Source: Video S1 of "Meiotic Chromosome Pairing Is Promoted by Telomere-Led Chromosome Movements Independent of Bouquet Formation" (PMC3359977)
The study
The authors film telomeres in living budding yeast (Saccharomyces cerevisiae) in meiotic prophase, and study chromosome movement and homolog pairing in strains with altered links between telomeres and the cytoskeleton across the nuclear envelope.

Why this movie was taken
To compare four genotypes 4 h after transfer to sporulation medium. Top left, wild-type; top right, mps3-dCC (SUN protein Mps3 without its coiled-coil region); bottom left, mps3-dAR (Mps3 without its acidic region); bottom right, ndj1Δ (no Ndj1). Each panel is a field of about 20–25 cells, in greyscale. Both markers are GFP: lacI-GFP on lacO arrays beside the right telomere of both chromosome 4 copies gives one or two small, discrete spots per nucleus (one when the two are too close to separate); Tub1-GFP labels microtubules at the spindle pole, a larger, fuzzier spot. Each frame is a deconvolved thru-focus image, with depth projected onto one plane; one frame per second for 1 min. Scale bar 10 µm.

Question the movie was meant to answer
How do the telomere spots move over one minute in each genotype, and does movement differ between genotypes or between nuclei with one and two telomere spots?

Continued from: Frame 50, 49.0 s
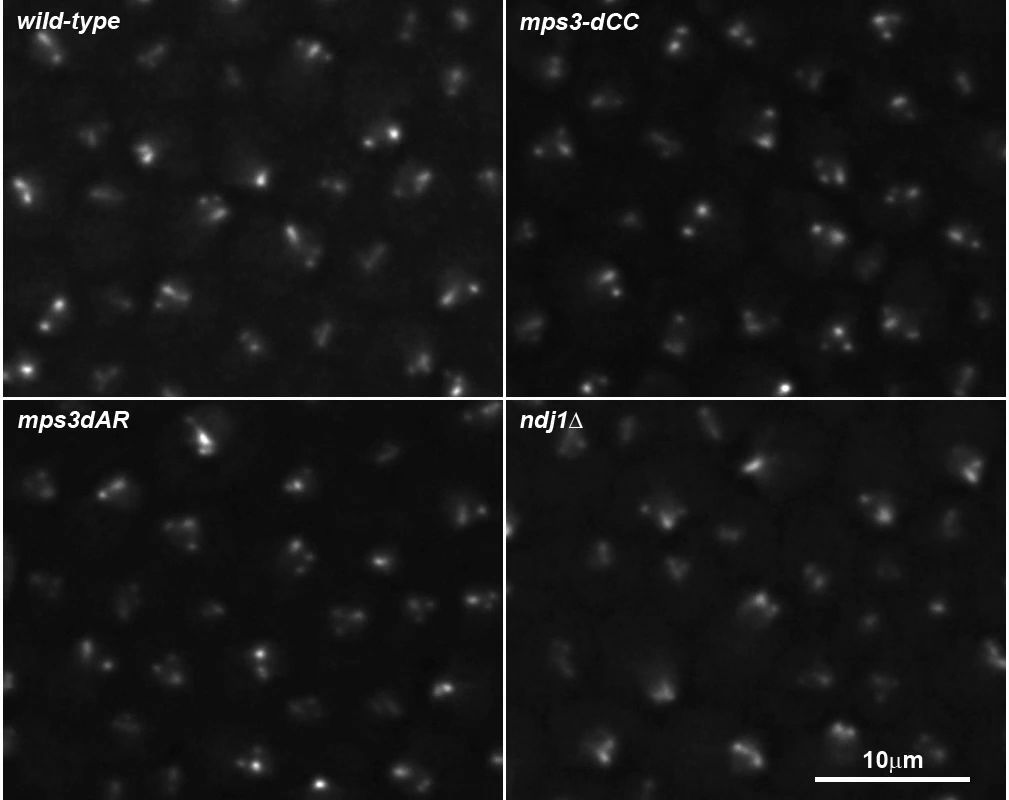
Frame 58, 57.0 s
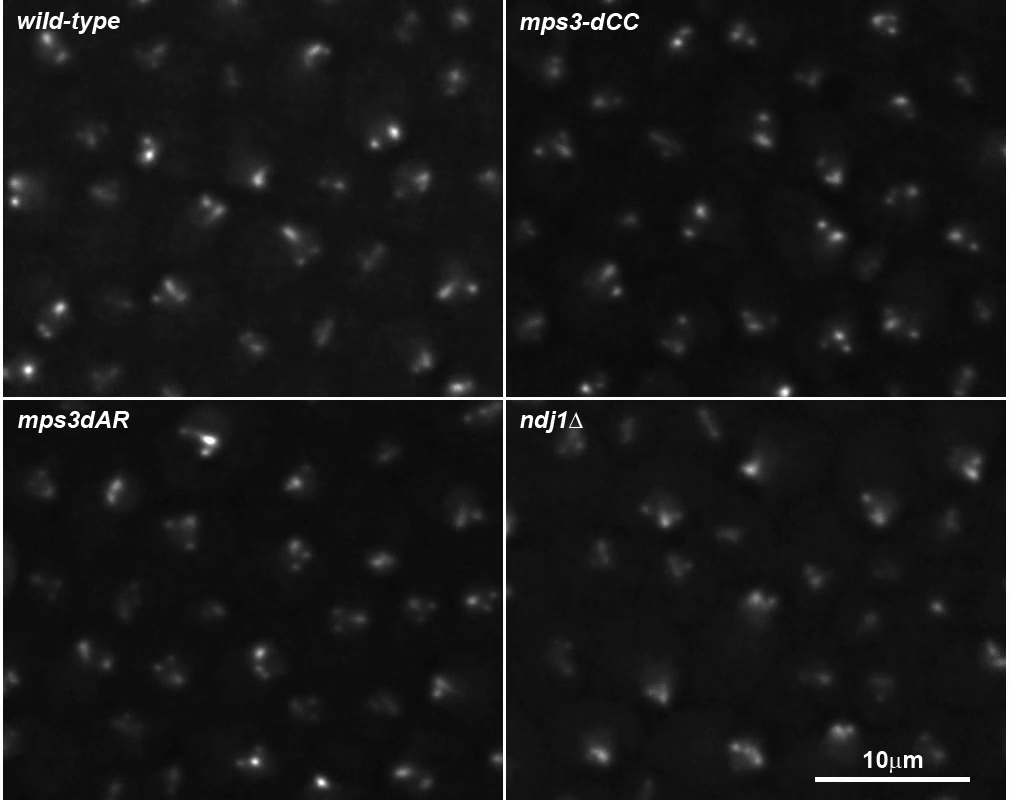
Wild-type nuclei are still being rearranged in short bursts near the end of the minute. The left-edge diagonal rod tightens by 53–54 s, then opens between 55 and 56 s into two stacked foci a little over 1 µm apart. The upper-left cluster stretches into a close upright pair by 53 s and holds it. This quick change followed by a pause again fits intermittent pulling on envelope-attached telomeres. In the lower-left nucleus, the two small spots resolve from each other again by 50 s and then stay about 1.9 µm from the pole and 0.6 µm apart, so the pair remains close to each other during a pause as well as during a pull.

In mps3-dAR, the bright nucleus's arm pivots gradually from diagonal to nearly horizontal while staying continuous, which favours a swinging microtubule bundle over an isolated telomere excursion. A neighbouring rod turns upright between 56 and 57 s. The separated mps3-dCC pair keeps its spacing, while in another nucleus a spot closes against the bright focus by 55–57 s. One ndj1Δ rod also shortens to a compact focus, possibly by tilting. All four strains therefore still move, but relative speeds and one-spot versus two-spot mobility need spot-by-spot tracking.

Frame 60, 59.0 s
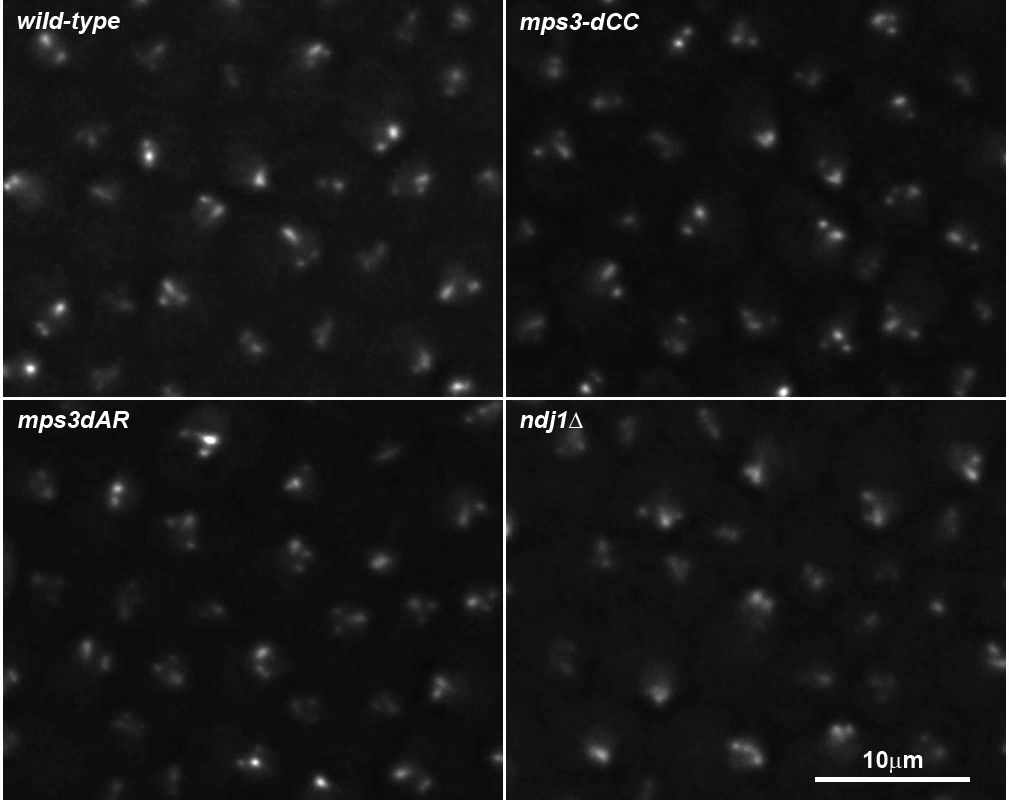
Telomeres end the minute still moving in abrupt steps, and not only in wild-type. In the wild-type left-edge nucleus, the stacked foci hold until 58 s, then the lower one jumps about 0.8 µm to sit diagonally beside its partner by 59 s. The foci both reorient and draw closer, from about 1.0 to 0.65 µm, while the partner barely moves, which fits a sudden pull on one chromosome end, although nuclear rolling remains possible.

One mps3-dCC nucleus moves just as fast: its outlying spot, about 1.5 µm away at 57 s, moves about 0.8 µm in a second and merges with the brighter cluster by 59 s. Mps3 without its coiled coil thus probably still passes on rapid force. In mps3-dAR, the newly upright rod resolves into two foci, while the bright nucleus keeps its arm. The ndj1Δ clusters change shape only modestly.

Across the minute, what sets wild-type apart is how often long steps occur. Most foci in every strain move only about 0.06–0.07 µm in a typical second, but steps longer than 0.3 µm make up about 3% in wild-type and about 1.2% in each mutant. No strain is immobile, the mutants cannot be ranked among themselves, and one-spot and two-spot nuclei cannot be compared here.

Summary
In budding yeast meiotic prophase, other work shows that Ndj1 and Mps3 link telomeres across the nuclear envelope to Myo2 and actin cables, which drag chromosome ends (PMC7781623). Here lacI-GFP spots stay within about 2 µm of the Tub1-GFP spindle-pole signal, roughly one nucleus, and move in bursts that often reverse. In wild-type, left-edge foci split by 1 s, join by 9 s, merge, reopen at 20–22 s and split again at 38 and 56 s; one jumps about 0.8 µm between 58 and 59 s. A right-edge spot leaves its pole at 20–21 s, returns by 22 s, and after 34 s runs out to 1.8 µm and stays out. In the mps3-dCC strain, a spot leaps about 0.9 µm between 39 and 40 s, and another rejoins its cluster at 57–59 s. In mps3-dAR, a spot leaves its cluster at 26 s, and another runs about 1 µm inward from 39 to 41 s. Most ndj1Δ clusters change modestly, though one closes from 1.25 to 0.6 µm between 29 and 36 s. Intermittent pulling fits the abrupt steps, but actin is unlabelled, and rolling or tilting of nuclei could contribute.

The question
The movie answers this partly. In all four strains, telomere spots mix pauses with shifts, and the median one-second step of tracked foci is similar, 0.06–0.07 µm. Wild-type stands out by its long steps: about 3% exceed 0.3 µm, against about 1.2% in each mutant. About a dozen clear steps above 0.5 µm occur in seven wild-type nuclei, three in three mps3-dCC nuclei, four in a single mps3-dAR nucleus, and two in ndj1Δ, where the brighter focus itself shifts. So all three mutants probably make fewer fast moves than wild-type, but their order is not resolved. The contrast rests on few nuclei and weakens when only the brightest foci are compared; foci were tracked without separating telomere from pole. Reduced ndj1Δ motion agrees with 3D tracking elsewhere (PMC8656277). The one-spot versus two-spot comparison is not answered: spots merge with the tubulin signal or each other, and some nuclei change apparent class within seconds. Tracking every nucleus in 3D would be needed.

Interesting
1. Neighbouring nuclei of one genotype differ greatly. Throughout the minute, some wild-type nuclei barely change while others repeatedly rearrange. They may be at different meiotic stages, or in long pauses. I am confident of the variation, not its cause. Longer filming with a synaptonemal complex marker such as Zip1, in another colour, would test this.

2. In the wild-type lower-left nucleus, two small spots stay about 0.4–0.65 µm apart whenever they can be resolved, while their distance from the pole swings from about 0.8 to 1.9 µm. Both chromosome 4 ends may travel as a unit, perhaps as already paired homologs; nearby ends dragged together without pairing would look the same. Confidence is moderate for the joint motion and low for pairing. Comparing homologous with non-homologous tagged ends in two colours would test it.

3. In one mps3-dAR nucleus, a continuous arm from the bright focus pivots by about 40° between 50 and 59 s, ending nearly horizontal. A swinging microtubule bundle is plausible, with moderate confidence, and might mean that the spindle pole or nucleus turns. Two-colour tubulin and telomere imaging with a pole marker, with and without a microtubule inhibitor, would separate these.

